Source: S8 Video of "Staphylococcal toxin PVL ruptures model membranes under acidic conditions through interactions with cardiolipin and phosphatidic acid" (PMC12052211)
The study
The authors examine how PVL, a two-part toxin secreted by Staphylococcus aureus, acts on human macrophages and their membranes, using purified toxin and live bacteria.

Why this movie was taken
It is one of three matching infection movies (wild type, pvl deletion mutant, complemented mutant). Here, macrophages differentiated from human THP-1 monocytes were infected (10 bacteria per cell) with the Δpvl mutant of strain SF8300 (USA300) in which pvl has been restored. After 30 min they were washed, given lysostaphin for 40 min to kill bacteria outside cells, washed again and imaged. Red is TMRM, a membrane-potential dye; the paper's legend says it marks healthy mitochondria and also bacteria. Blue is Draq7, a DNA dye that enters only cells with a broken plasma membrane (dead cells). Grey is bright-field. Single panel, widefield, 10x objective. Printed clock 00:00 to 12:00, apparently hours; 25 frames fit the 30 min interval in the methods, although the caption says 15 min. Scale bar length not stated for the movie.

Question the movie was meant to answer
What happens to the macrophages and the bacteria over time with this strain, and when?

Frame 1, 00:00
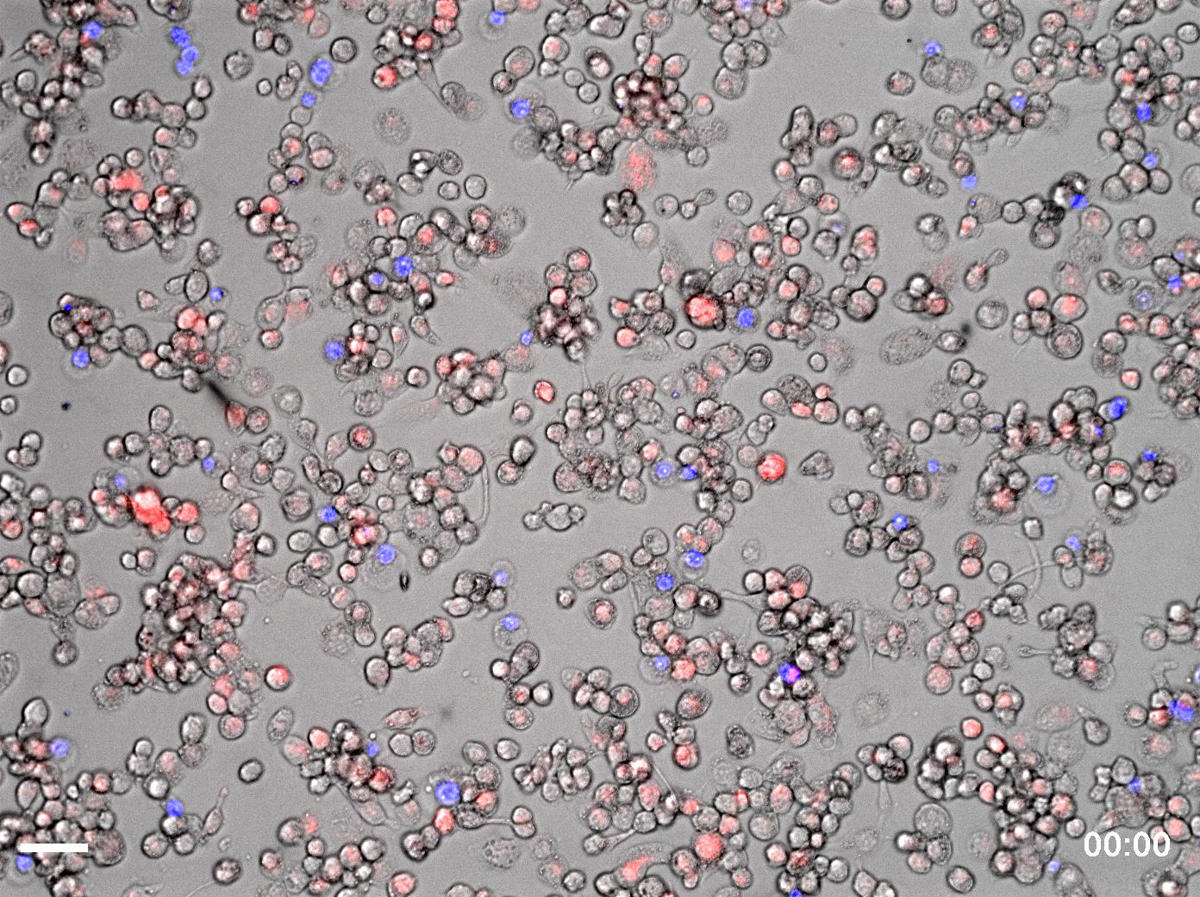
The macrophages have engulfed *S. aureus* and are mostly still intact, so this is the intracellular phase before any widespread killing. A macrophage normally encloses bacteria in a phagosome and acidifies and oxidises it to destroy them, but *S. aureus* can survive there and later escape. The restored pvl gene lets these bacteria make LukS-PV and LukF-PV. From other work, LukS binds the C5a receptor on human phagocytes, LukF joins it (CD45 is its reported receptor), and the two assemble into an eight-subunit pore. Because lysostaphin removed the outside bacteria, the movie asks whether and when those inside kill their host and regrow.

Most cells exclude Draq7, so their plasma membranes hold. Many are round and clustered, while some are spread flat or extend thin processes, as adherent THP-1 macrophages do. TMRM accumulates to very different degrees from cell to cell, showing polarised mitochondria in many; at this magnification, bacteria inside could add to it unseen. The scattered Draq7-stained nuclei, a small minority, belong to cells already dead, probably from differentiation, handling or early toxin damage; this frame cannot say which. The medium between cells shows no obvious bacterial growth.

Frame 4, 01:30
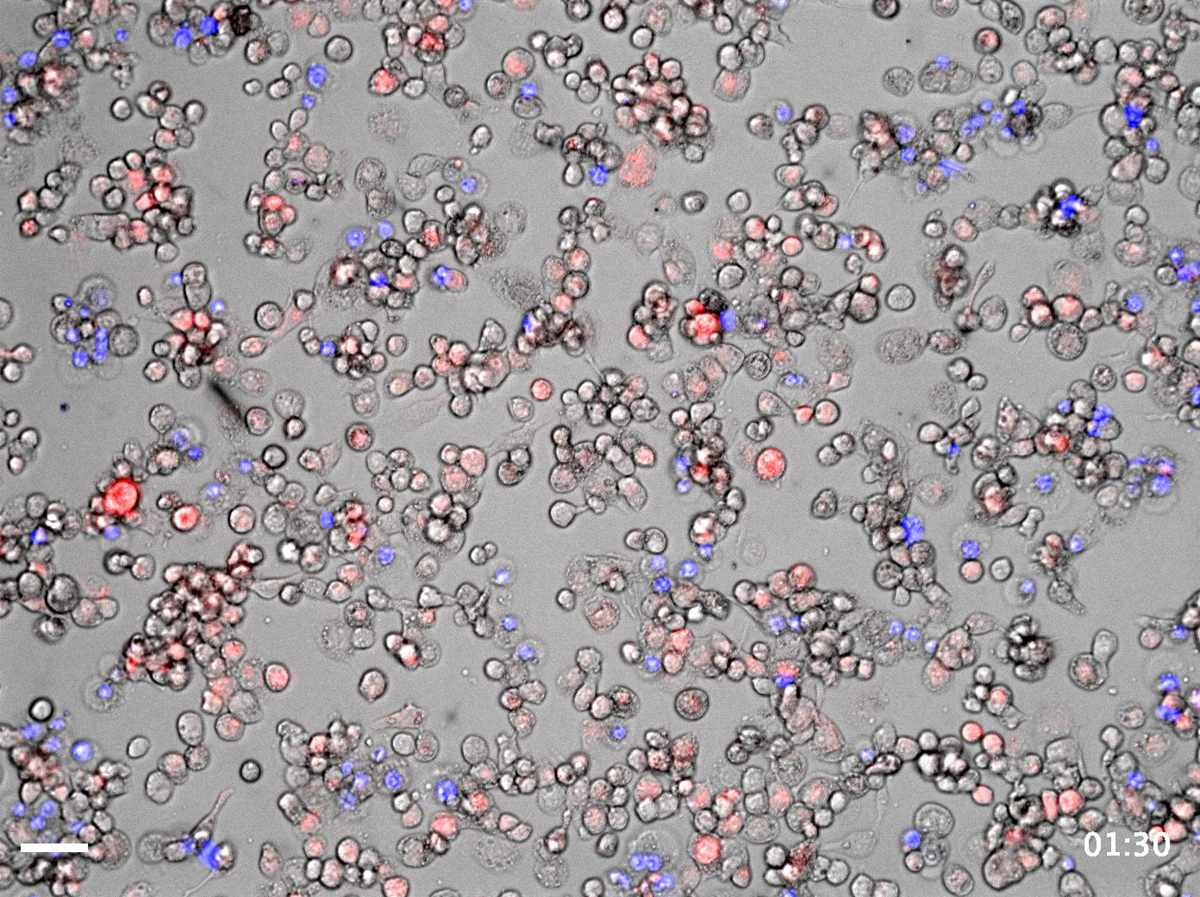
Macrophages have begun to die in appreciable numbers, losing their plasma-membrane barrier while most of the population is still alive. Draq7-stained nuclei rise steadily from the first half hour and slightly more than double by 01:30, from about 60 to 130 in this field, so killing starts without a clear lag and gathers pace slowly. Several stained nuclei sit inside pale, ballooned outlines, which fits lytic death: water and ions enter through a leaky membrane, the cell swells, and the dye reaches its DNA.

The deaths are patchy. Some clusters gain several stained nuclei within an hour, while others nearby gain none and keep their TMRM signal. Neighbours may have taken up similar bacterial loads, or toxin from a lysed cell may be reaching those touching it. PVL pores, which in other work also trigger the inflammasome in human monocytes and macrophages, are a plausible cause, but α-toxin or LukAB could contribute; this movie alone cannot separate them.

Survivors still move and change shape, and no bacterial outgrowth is visible, so this killing precedes any visible escape into the medium.

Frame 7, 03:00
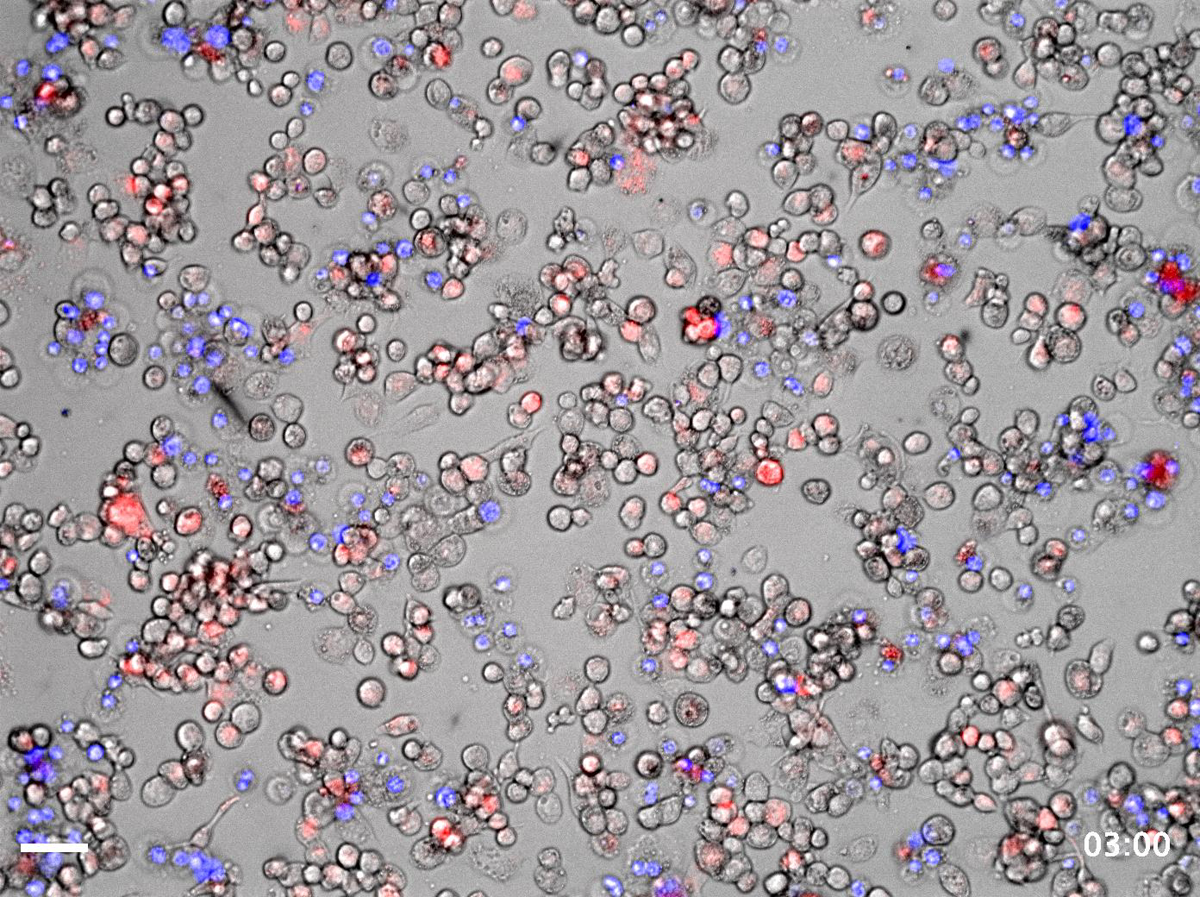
*S. aureus* is now probably multiplying inside and around the macrophages it has killed. Dense, granular TMRM patches build up beside or over Draq7-stained nuclei, faintly at first and strongly by 03:00. A macrophage with a ruptured membrane should not keep its mitochondria polarised, so this growing signal most likely comes from the bacteria's own membrane potential. At several foci, Draq7 entered first and the patch grew over the next hour or so, suggesting that lysis gives surviving bacteria access to nutrients and ends phagosomal restraint. In at least one cell TMRM rose before Draq7 entered, so some growth may begin before rupture.

Macrophage death also continues in clusters: one group holding TMRM at 01:30 has largely lost it and filled with stained nuclei by 02:30. Local toxin release could explain this, as could shared bacterial load. Many macrophages still exclude Draq7, and the bacterial patches remain confined to dead cells rather than filling the medium.

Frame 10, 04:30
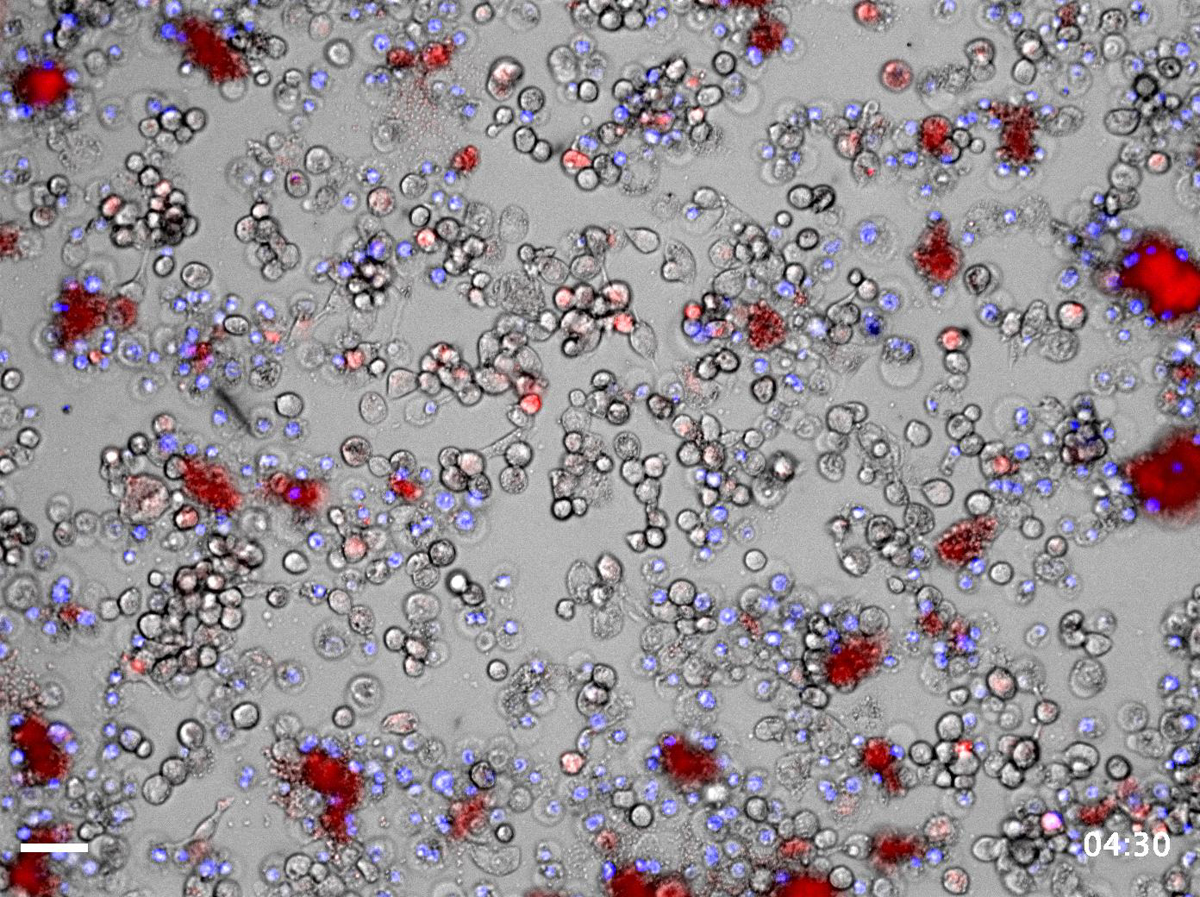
*S. aureus* has broken out of the dead macrophages and now grows as expanding microcolonies. About 35 granular TMRM patches are present, and those that fitted within one or two cells at 03:00 now span several cell widths, with Draq7-stained nuclei in or around them. The two most advanced colonies cover five to ten times more area, compatible with two to three or more bacterial divisions in 90 minutes. Fine grains spread from some colonies into the medium, so the bacteria are no longer confined to host remains.

Macrophage death accelerates alongside: Draq7-stained nuclei nearly double, to more than 400, and are about three times denser beside the colonies than far from them. Local toxin could explain this, although colonies also begin where cells have already died. One granular cell swells into a pale balloon before Draq7 enters about 30 minutes later, consistent with osmotic lysis through a leaky membrane.

TMRM also fades in many macrophages that still exclude Draq7, even far from colonies by 04:30, suggesting that mitochondria depolarise before rupture, although colonies taking up dye or changed display scaling could contribute. Some smooth, bright cells lose TMRM without forming colonies, so their signal was probably mitochondrial. PVL's share cannot be judged here.

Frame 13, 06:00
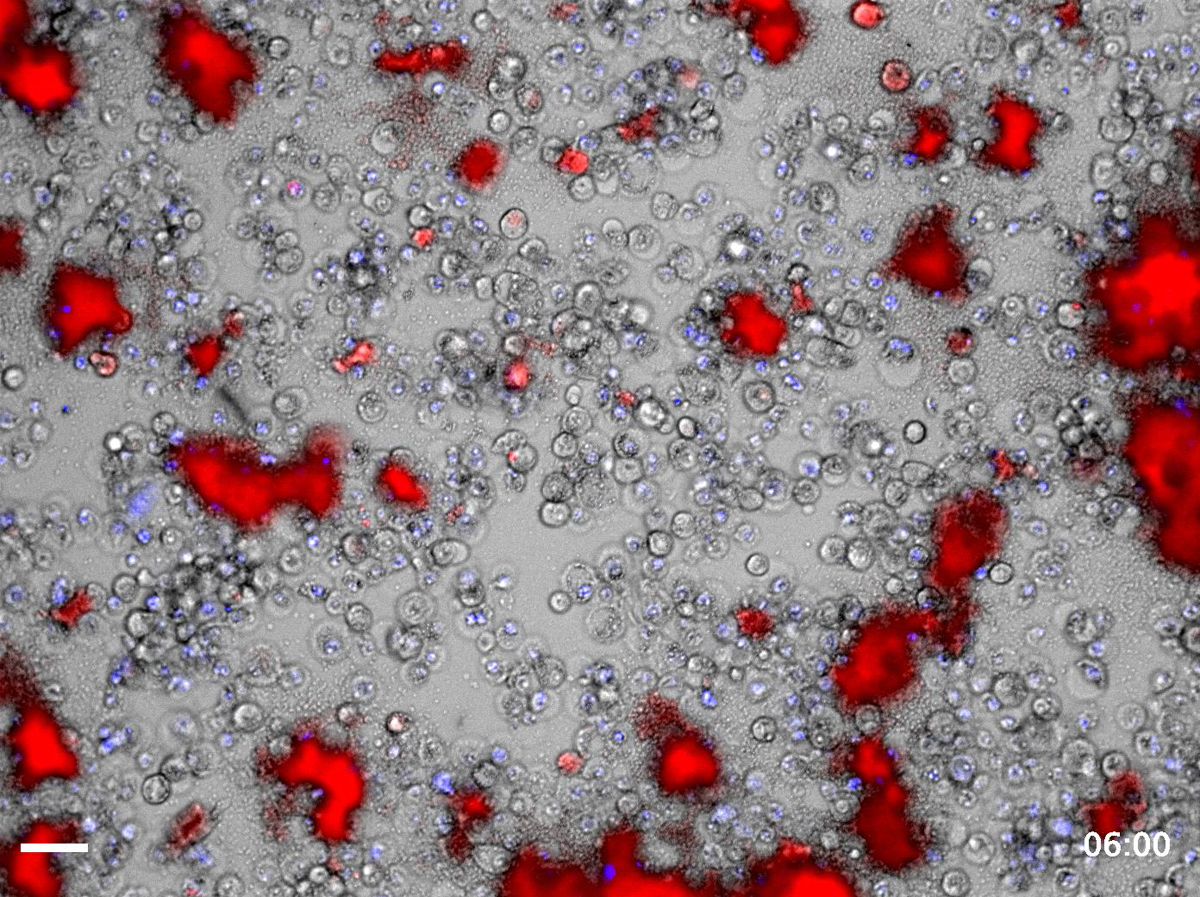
The macrophage population is collapsing while *S. aureus* takes over the well. Draq7-stained nuclei peak in number at about 05:00, and macrophage TMRM is mostly gone by then. Tight clusters that were still sharply outlined at 04:30 turn pale, swollen and grainy, some by 05:00 and most by 05:30. At 05:00 stained nuclei are still about twice as dense beside colonies as far away, yet TMRM loss is just as complete far away. This fits toxins and other bacterial products diffusing from the colonies better than each cell's own bacterial load, though slower death from internal bacteria remains possible.

The bacteria keep dividing: colony area more than triples, colonies brighten, and neighbouring ones fuse. Fine grains, probably single bacteria and small clumps, thicken around the colonies by 05:00 and cover much of the open medium by 06:00.

Draq7 now underreports death. Many ghost-like cells show little dye, and nuclei already stained at 04:30 lose more than half their signal by 06:00, mostly between 05:00 and 05:30, while shrinking. Chromatin is probably condensing or being degraded, perhaps by secreted staphylococcal nuclease, although dye depletion or display scaling could contribute. A few rounded cells retain TMRM, which could be mitochondrial or bacterial.

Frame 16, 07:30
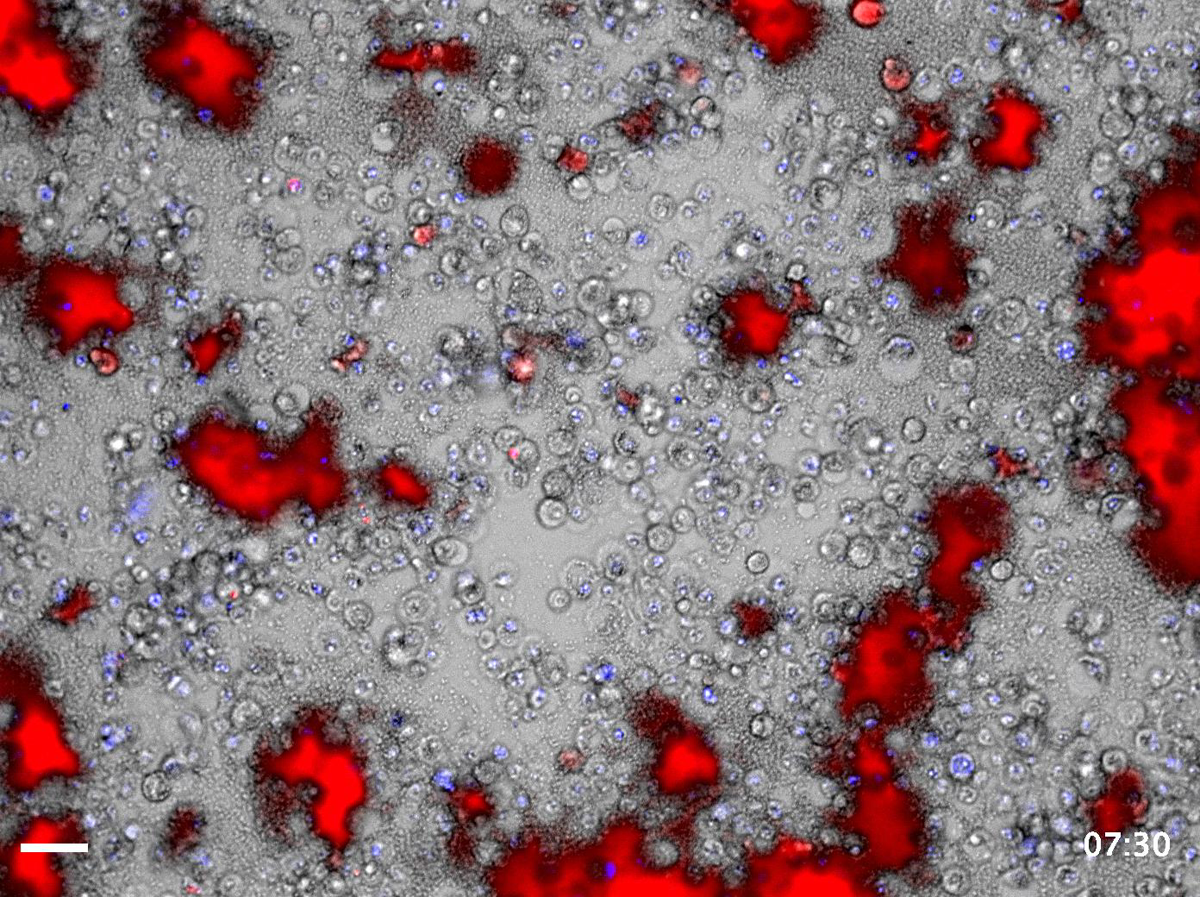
*S. aureus* now grows mainly as a lawn across the well. Fine grains, probably single bacteria and small clumps, thicken around the colonies and fill most of the medium left open at 06:00, chiefly by 07:00. The last clear gap lies among dead macrophages far from large colonies, as expected if bacteria spread outward from those colonies while continuing to divide.

The colonies themselves have slowed and then stopped spreading: their total area grows only by about a quarter, all of it by 07:00, after more than tripling over the previous 90 minutes. Shedding of cells into the lawn, or crowding with limited oxygen and nutrients, could explain this. TMRM still brightens in most colonies until about 06:30 to 07:00, so their bacteria are energised as spreading ends, and then it dips slightly. A few colonies widen while their TMRM dims, and most lawn bacteria show little TMRM. Dye shared among more bacteria is a likely reason, though falling membrane potential is possible; the dimming need not mean bacterial death.

The macrophages remain largely as collapsed or swollen ghosts, with little new Draq7 staining. A few round cells keep TMRM, but most of these fade, so host killing was essentially complete before the lawn finished filling in.

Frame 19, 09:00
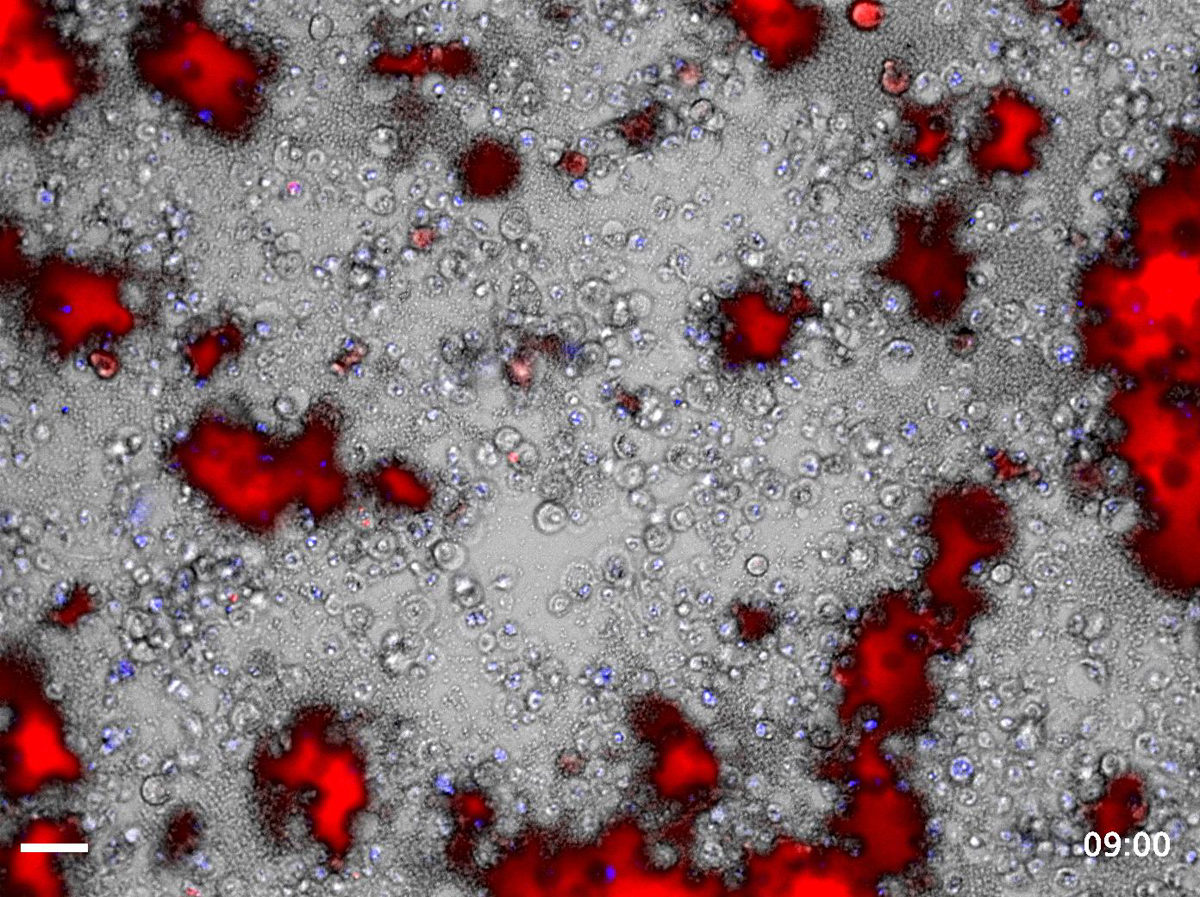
*S. aureus* has nearly stopped expanding, so the infection is settling into a crowded plateau. Bacteria dividing every half hour, as they roughly could in rich medium, would increase about eightfold over this interval, yet the colonies keep almost the same outlines and neighbours gain only slightly ragged fringes. The lawn thickens modestly, and more single grains settle in the last clear gap without closing it. Nutrient and oxygen limitation is the likely brake, although upward growth or shedding into the medium could hide some division.

TMRM dims gradually in several colonies while their outlines hold. With so little spreading, dilution of dye among more bacteria explains this less easily than at 07:30. Lower membrane potential in starved, oxygen-poor bacteria becomes more plausible, but bleaching remains possible.

The macrophage ghosts stay in place, and Draq7 staining changes little. Most of the few round TMRM-positive cells fade further; one stays bright, and whether its signal is mitochondrial or bacterial remains unclear.

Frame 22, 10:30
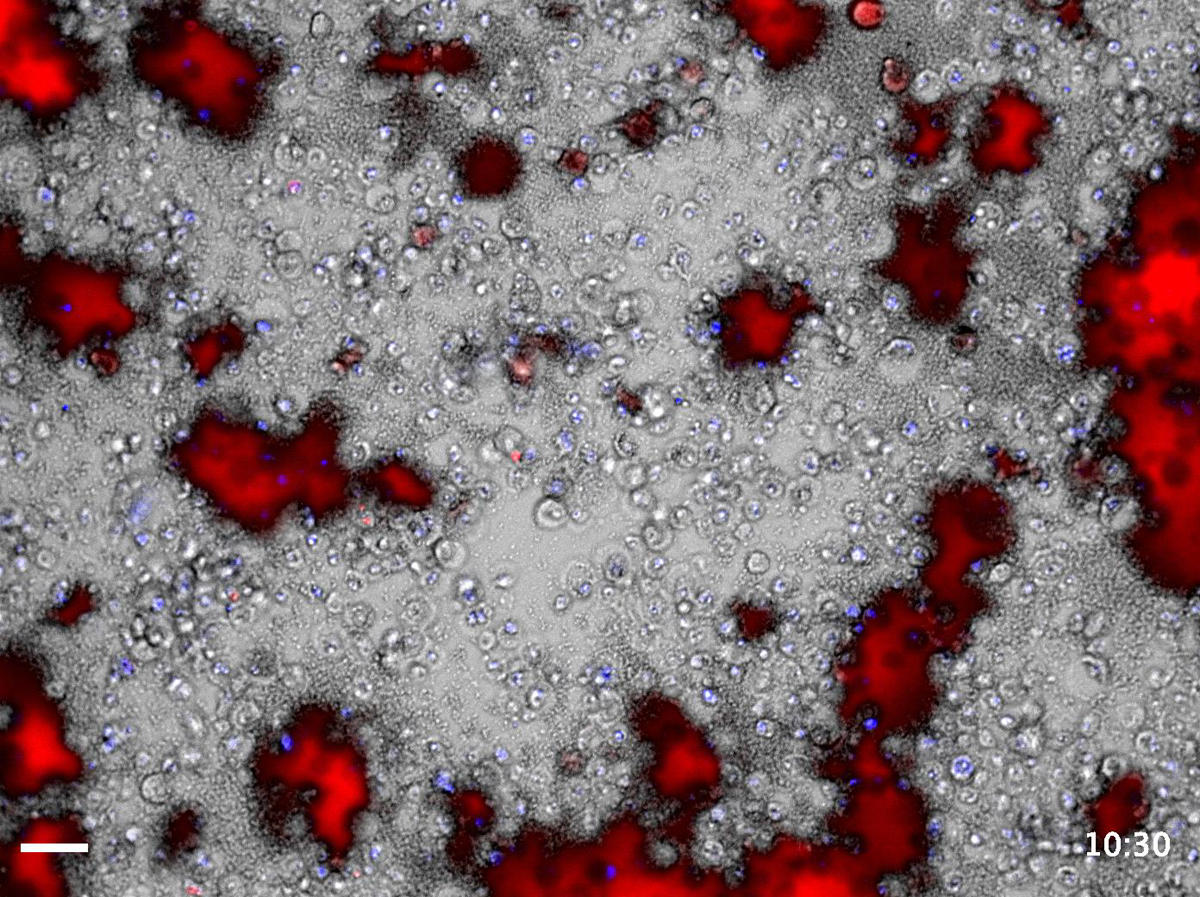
*S. aureus* stays at its plateau: colonies keep almost the same outlines for another 90 minutes, and the lawn still leaves the last clear gap thinly covered. Bacteria with nutrients and oxygen should have closed that gap, so resource limitation remains the best explanation, although this view would miss upward growth.

TMRM keeps declining slowly in several colonies that do not spread, which fits bacteria lowering their membrane potential as they enter a stationary-like state. Bleaching or dye loss could do the same. The signal that remains suggests many colony bacteria are still energised.

A few Draq7 spots appear or strengthen in colonies, one building up at a colony edge from 09:30 and another showing inside a fused colony by 10:30. These may be remnant macrophage nuclei newly reached by dye or unmasked as TMRM dims, or DNA from dead bacteria. They do not signal a new wave of host death: the ghosts stay in place, and the few round TMRM-positive cells mostly keep fading, with one still bright.

